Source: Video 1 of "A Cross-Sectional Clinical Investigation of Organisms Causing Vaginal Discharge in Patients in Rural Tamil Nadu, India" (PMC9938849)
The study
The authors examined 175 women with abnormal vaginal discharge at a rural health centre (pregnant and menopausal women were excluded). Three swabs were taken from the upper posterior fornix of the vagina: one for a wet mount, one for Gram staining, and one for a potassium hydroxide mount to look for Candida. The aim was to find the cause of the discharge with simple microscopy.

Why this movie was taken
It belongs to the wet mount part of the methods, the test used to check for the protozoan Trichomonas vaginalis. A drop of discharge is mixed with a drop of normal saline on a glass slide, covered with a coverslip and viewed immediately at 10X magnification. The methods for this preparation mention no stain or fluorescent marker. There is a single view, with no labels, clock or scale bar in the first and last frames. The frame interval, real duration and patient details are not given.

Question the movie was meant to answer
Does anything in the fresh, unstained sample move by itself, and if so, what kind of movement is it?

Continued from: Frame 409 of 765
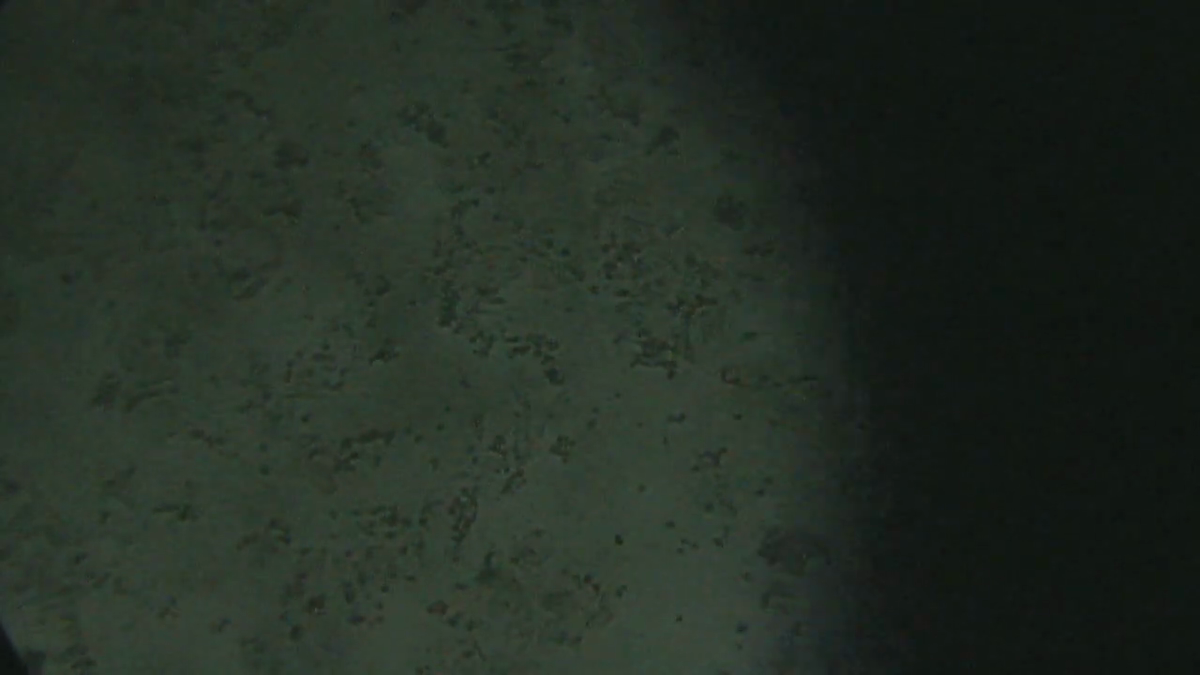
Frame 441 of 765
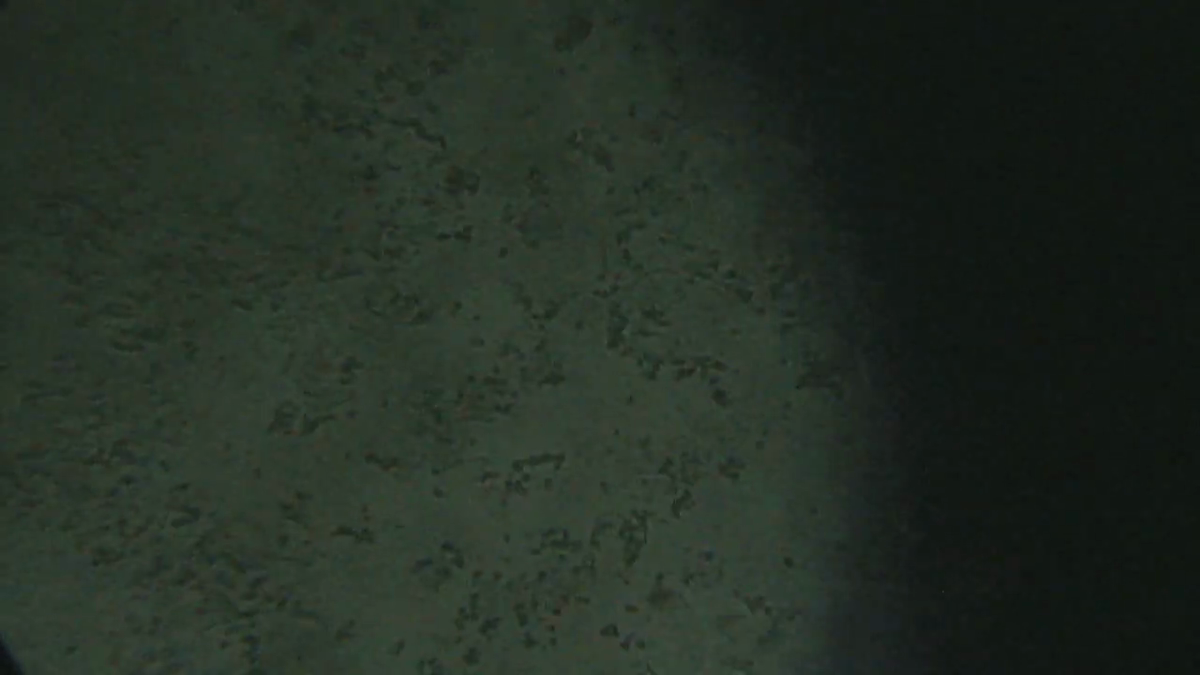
The small moving cell near the shaded edge drifts a little closer to the stationary pair, by less than one body width, and then the whole suspension is carried off, as someone probably moves the slide. Until about two-thirds of the way through the interval, clumps and other singles keep their places; everything then shifts quickly toward the shaded edge and stops. Unlike the earlier shared shifts, this one leaves the field rim almost still, so camera movement does not explain it. The curved chain and its neighbouring clumps keep their spacing, and so does a well-separated single cell. Saline flow would probably have carried loose cells farther than adherent ones and distorted that pattern.

The moving cell then passes under the shade with its neighbours, the beaded strand and the broad patch, so it can no longer be followed. A new, crowded area enters from the opposite side. Its streaked look is probably optical blur, not elongated cells, and motility there cannot yet be judged.

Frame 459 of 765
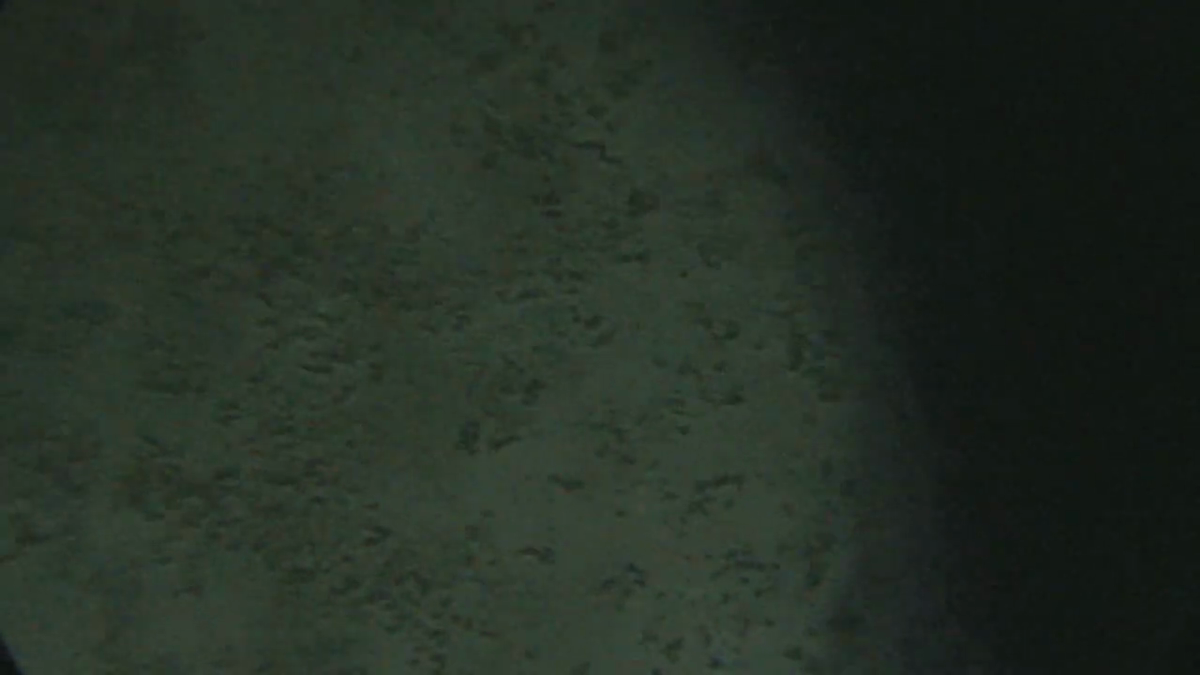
The cells of the discharge are carried along together again, so the stop I described last time was only a pause in what is probably the slide being moved. Across the whole interval the suspension travels toward the shaded edge, a little unevenly, while the opposite field rim hardly moves. The curved chain, the short strand, the clumps and a well-separated single cell are all displaced by nearly the same amount. Saline flow would probably have outrun the stuck cells with the loose ones and stretched the chain, so these cells are more likely settled on the glass or held in mucus.

The clumps look streaked during the travel and sharpen when it slows, which makes motion blur a good explanation for the streaks. More of the crowded area is now in view; its density probably reflects mucus-rich discharge mixed unevenly with saline. No cell visibly departs from the shared motion, but the blur would hide the slow, individual movement seen before the slide moved, so this stretch is a poor test for motility.

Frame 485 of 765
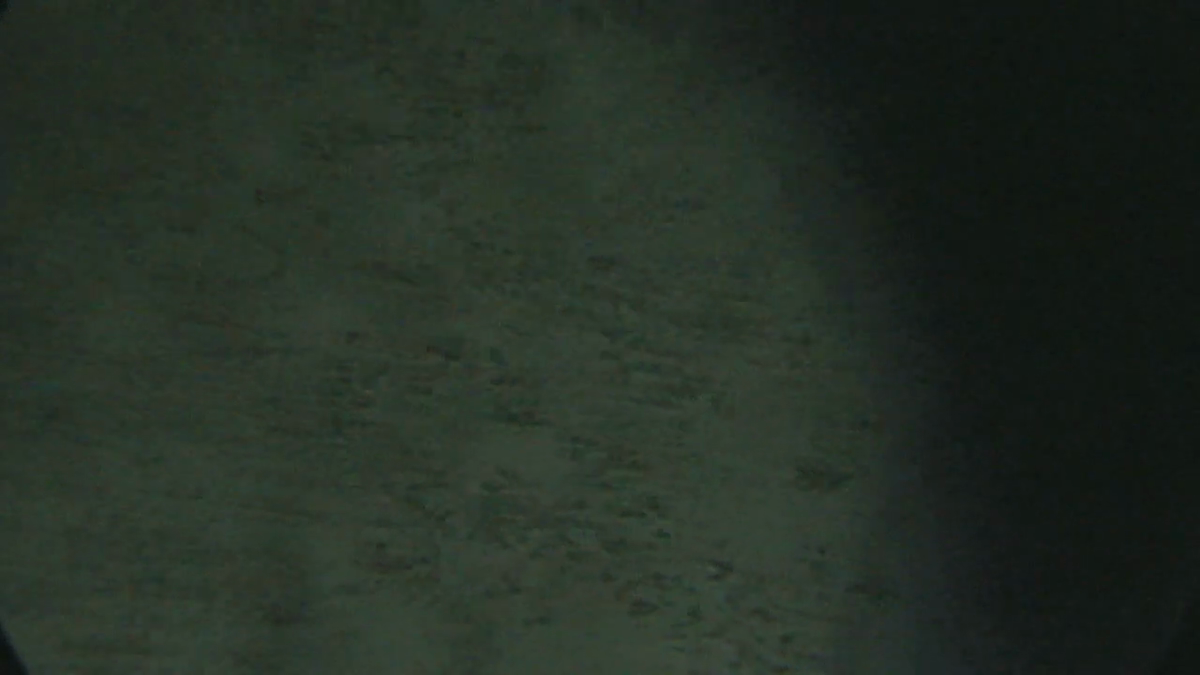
The cells of the discharge are still carried passively toward the shaded edge, probably because the examiner is scanning the slide for a better area. The travel is fast, slows around the middle and then speeds up again, while the opposite field rim stays almost fixed. A dark, compact cell knot and the clear fluid beside it keep their place next to the crowded area as all three cross the field, so this is again probably not saline flow, which would tend to pull loose cells away from bound ones.

During the slowdown the streaked cells sharpen into small, compact bodies and blur again afterwards, which strengthens motion blur as the explanation. A thin strand among the clumps shows briefly and moves with its neighbours; mucus is likeliest, though a Candida pseudohypha is possible. No cell visibly breaks from the shared motion in that slower stretch, but it is too short to test for trichomonads, and the streaking hides how many cells lie in the newly entering area.

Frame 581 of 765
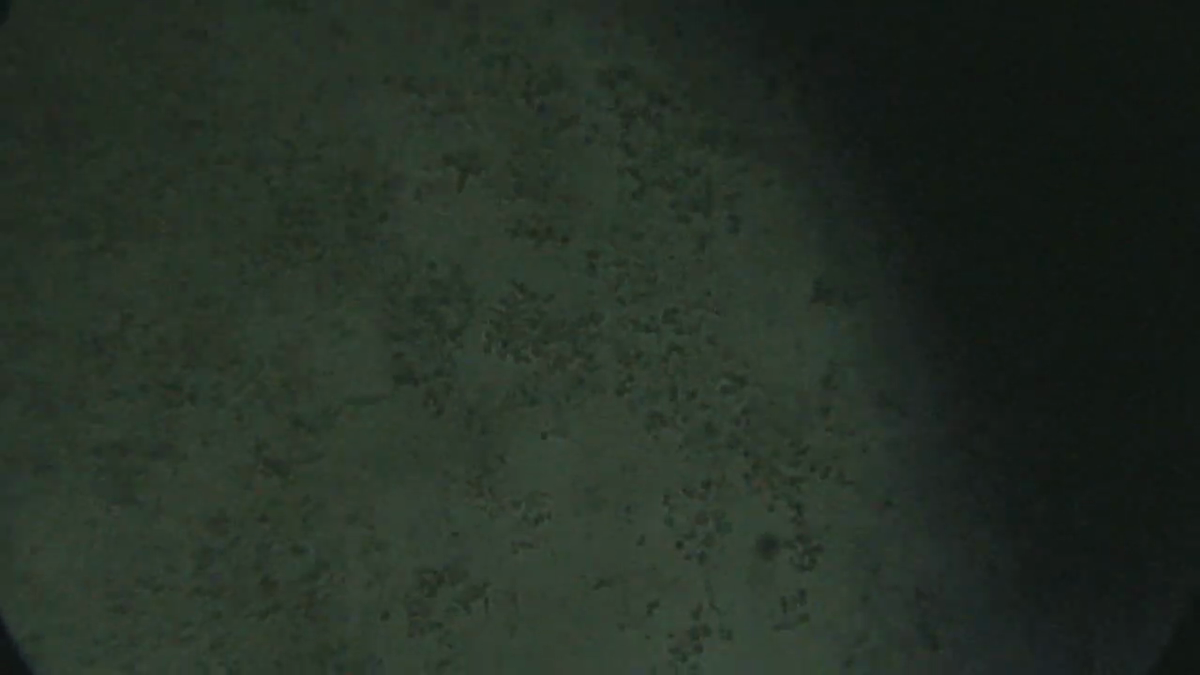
The crowded area comes to rest for roughly half of this interval, and several small cells in it move by themselves among still neighbours. One cell at the rim of a dense clump pivots on its attached end, tipping from upright to leaning outward while the clump stays fixed. Another moves around a stationary cell and then leaves it, covering two to three body widths. Others turn or separate from short chains. Because these movements differ in direction within one still field, flow or slide movement cannot explain them; live trichomonads, some attached and some free, fit best. Most cells, including the small rounded ones in loose, grape-like clumps, stay still. Those are probably mucus-bound leukocytes, though yeast clusters cannot be excluded without a scale.

The field then travels again, slowly at first, now mostly along the shaded edge, so the examiner has probably changed scanning direction. A large clump and a thin, curved strand move together, and the strand keeps its shape, as mucus or a Candida pseudohypha might. A larger, smooth, dark round body enters and moves roughly with nearby clumps, so it is probably an out-of-focus cell or small bubble, not a swimmer.

Cells near the opposite rim stayed streaked even at rest, so motion blur does not explain all the streaking, as I implied; optical blur contributes there.

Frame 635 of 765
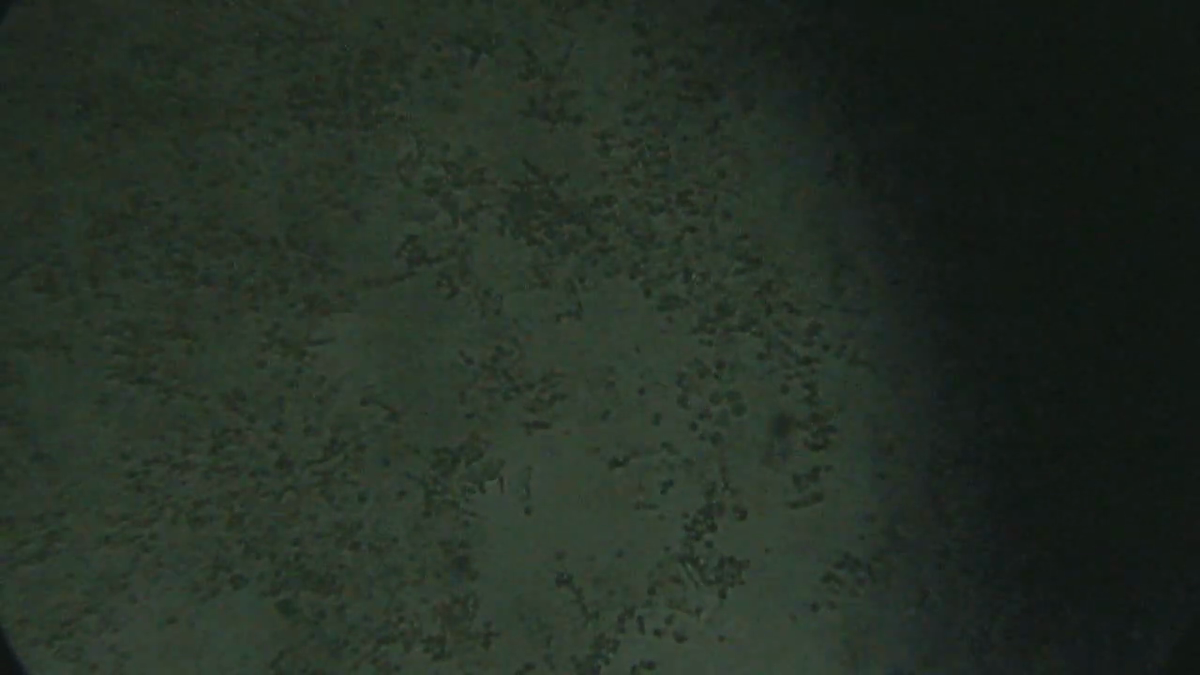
The cells of the discharge are carried a short way farther along the shaded edge and come to rest within the first third of the interval, and a few then move by themselves again. The same cell at the rim of the large clump is still attached: it first stands upright and then begins to lean outward, while the clump does not change. Nearer the shade, a single cell creeps about one body width toward a group of stationary cells, while another, on the far side of the large clump, moves by a similar amount in nearly the opposite direction. Opposed movements in one resting field speak against flow and for cells driving themselves, most probably trichomonads. A small bent group below the clump and most scattered singles keep their spacing, as leukocytes bound in mucus or settled on the glass would.

The dark round body travelled with its neighbouring clump and stopped with it. It stays diffuse while nearby cells look sharp, which supports a body at another depth, either a cell or a bubble. The thin strand still reaches a clump without bending or growing; mucus or a Candida pseudohypha remains possible.

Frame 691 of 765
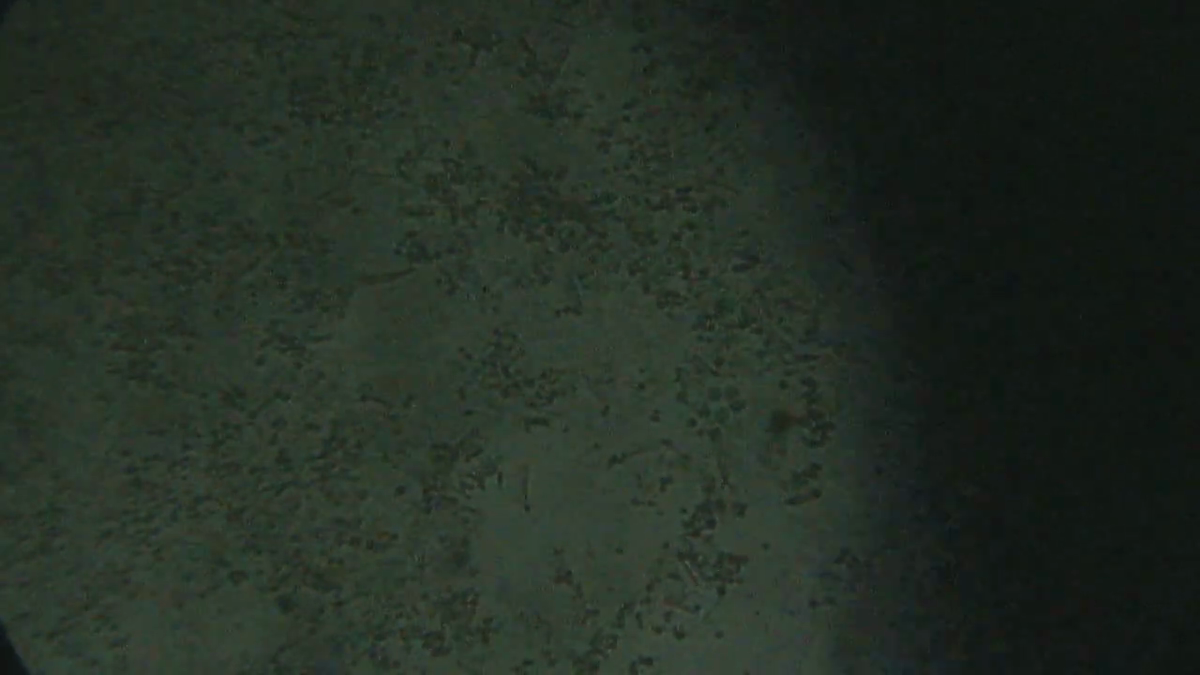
The field rests through the whole interval, and the few motile cells stand out clearly. The attached cell at the rim of the large clump tips over until it lies almost flat against it and then swings back up. This reversing, hinged motion is what beating flagella on a tethered trichomonad could produce, and steady flow could not. A second cell works free from the end of a short strand and moves away by about two body widths, changing its tilt as it goes. Two single cells near the large clump continue slowly in opposite directions.

Beside the dark round body, an open group of separate, rounded cells keeps its arrangement, although clearer fluid around it leaves room to move. These are more probably leukocytes settled on the glass or held in thin mucus, though immobile parasites could look the same. The dark body also stays beside its clump, and whether it is a cell or a bubble stays open. An oblong body below it and thin, straight rods within a nearby clump neither bend nor lengthen; they could be mucus strands, fibres or Candida pseudohyphae. A clump near the shade fades late as the shade advances, without moving away.

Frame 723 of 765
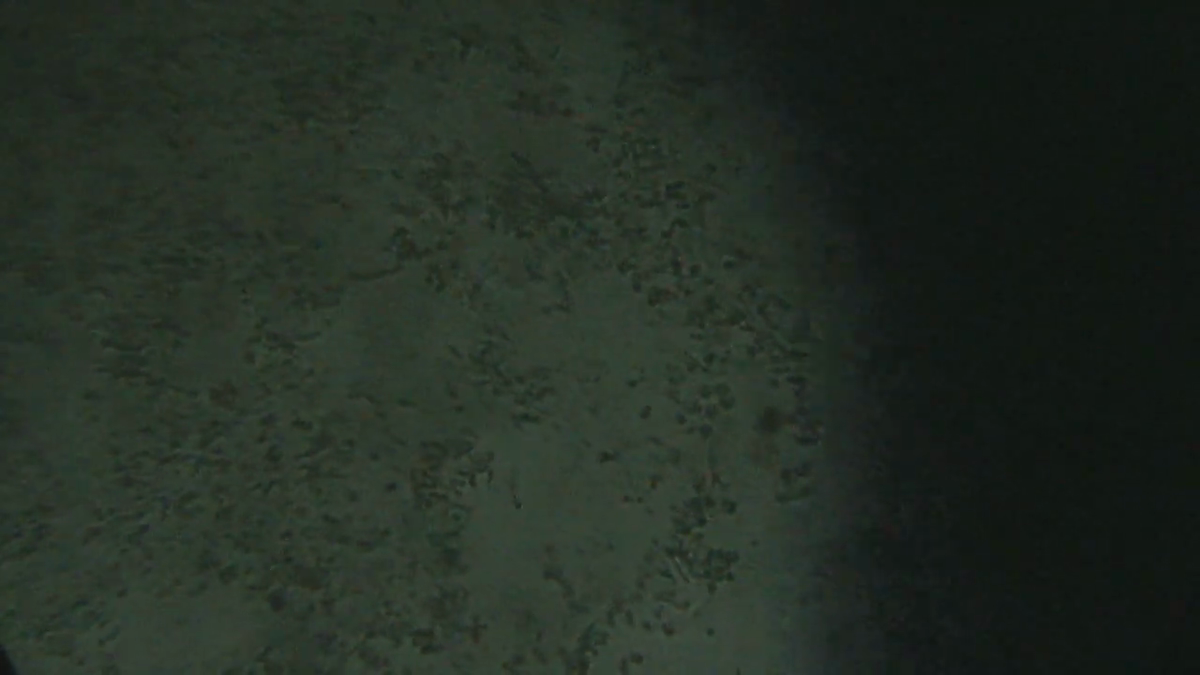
The cell that worked free of the strand now swims clear of it, turning from oblique to lengthwise while the strand end and its other neighbours stay put. The attached cell at the rim of the large clump keeps leaning out and begins to tip down again. Near the shade, the slow single cell reaches the stationary group it was approaching and can hardly be told apart from it, so it may have adhered. The slight drift that carries clumps, singles and the field rim together is camera movement and has been allowed for. Healthy neutrophils crawl at about 20 micrometres per minute in other preparations (PMC6177179). If this plays at an ordinary video rate, that would be too slow to explain these movements, so trichomonads remain the best reading.

The open group of rounded cells keeps its pattern beside the dark round body. Its cells look somewhat larger and rounder than many bodies in the nearby clumps, so the exudate may contain more than one cell type: swollen leukocytes, small epithelial cells or immobile trichomonads are possible, and focus could exaggerate the difference. The clump nearest the shade fades as the shade advances, without leaving.

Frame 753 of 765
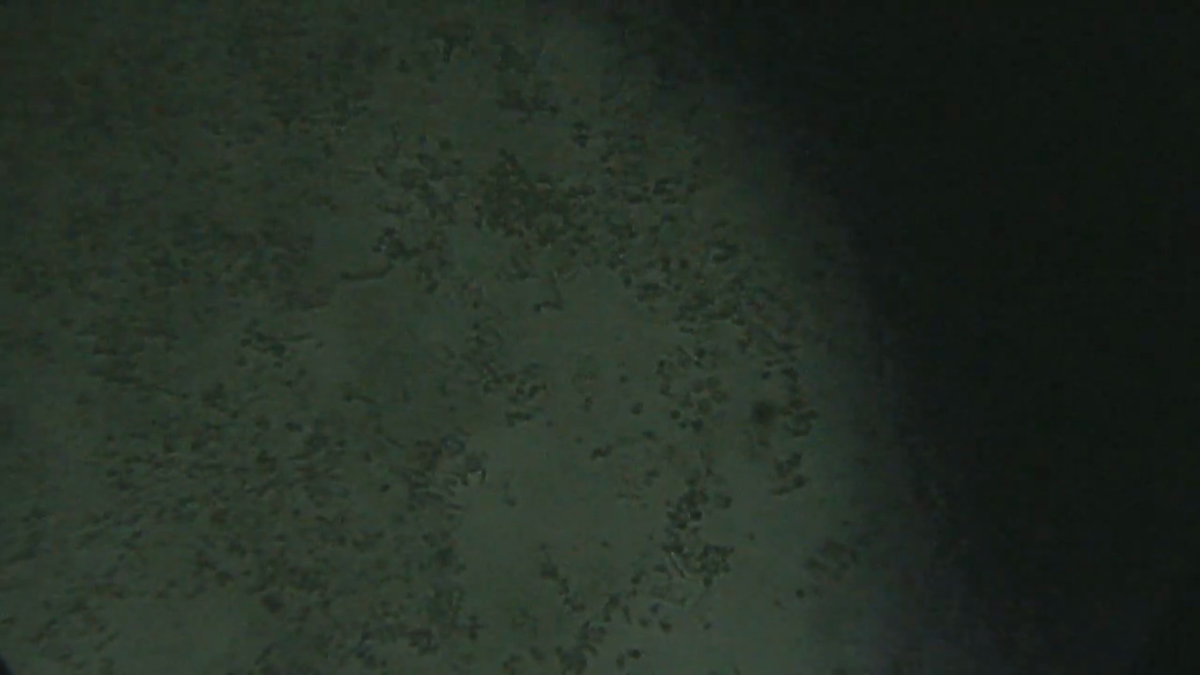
The freed cell keeps turning in the clearer fluid, now standing across its earlier direction, and moves a little farther from the strand. The attached cell at the rim of the large clump swings down until it again lies almost flat, as it did earlier, so its rocking repeats without detaching it. One cell swimming free and one pivoting in place could be the same organism, free and adherent, as trichomonads can be.

The open group of rounded cells holds its pattern beside the dark round body, apart from a small shift shared with the clumps. The clump nearest the shade is uncovered, hidden and uncovered again, each time in the same place relative to its neighbours, which confirms that its earlier fading was not departure. Leukocytes bound in mucus or settled on the glass remain likeliest for these still cells.

My suggestion of a second, larger cell type in the open group now looks weaker: the same cells alternate between pale, rounded outlines and smaller, darker ones without moving, as focus or compression would cause. The thin rods in the clump below neither bend nor lengthen, so mucus, fibres or Candida pseudohyphae stay possible.

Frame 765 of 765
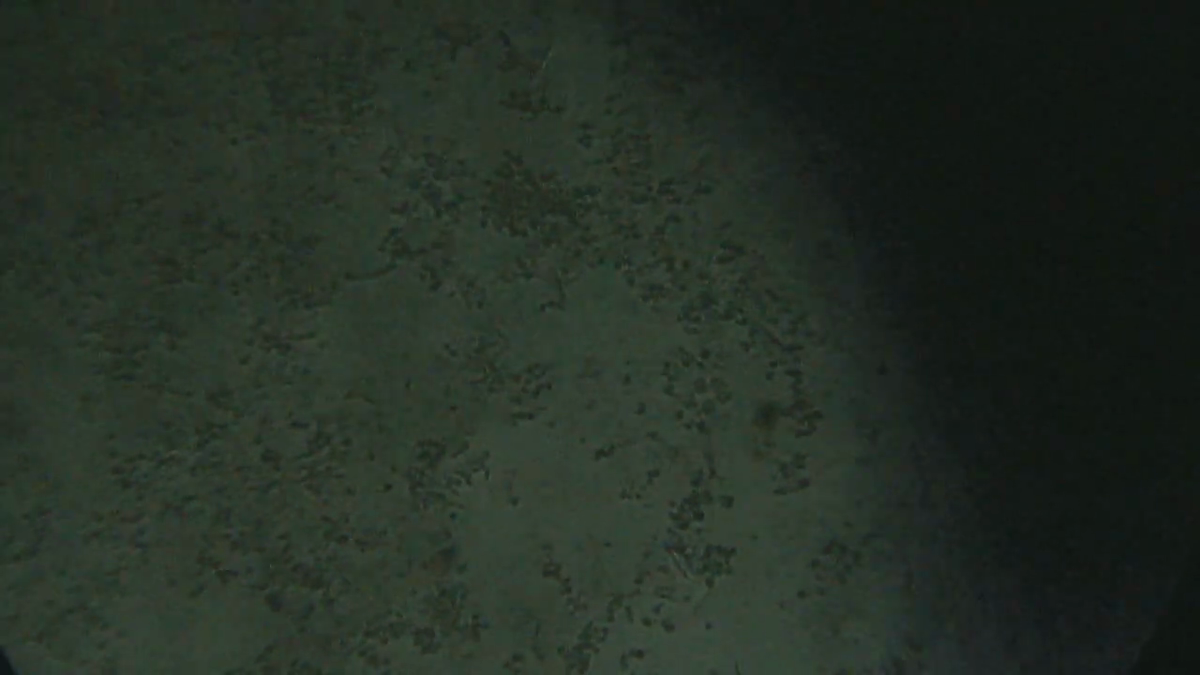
The movie ends with most of the discharge still and a few cells moving by themselves. The cell freed from the strand edges away a little farther, while the attached cell at the rim of the large clump stays low with little change. The open group of rounded cells and the clump below it keep their arrangement beside the dark round body, so leukocytes settled on the glass or held in mucus remain the likeliest reading for those. One small body becomes distinct near the shaded edge late in the interval, but no path leads to it; changing shade or focus explains it better than arrival. The rods neither bend nor lengthen.

Across the movie, the large movements were shared ones from slide or camera, but a small minority of cells moved against still neighbours: a slow, curving glide before the slide was moved, and pivoting, turning and departure afterwards. That pattern is most consistent with live trichomonads, without proving them, because flagella are not resolved. Stillness would not have excluded them either: in one study, wet mount found 59% of culture-positive infections (PMC4662743).

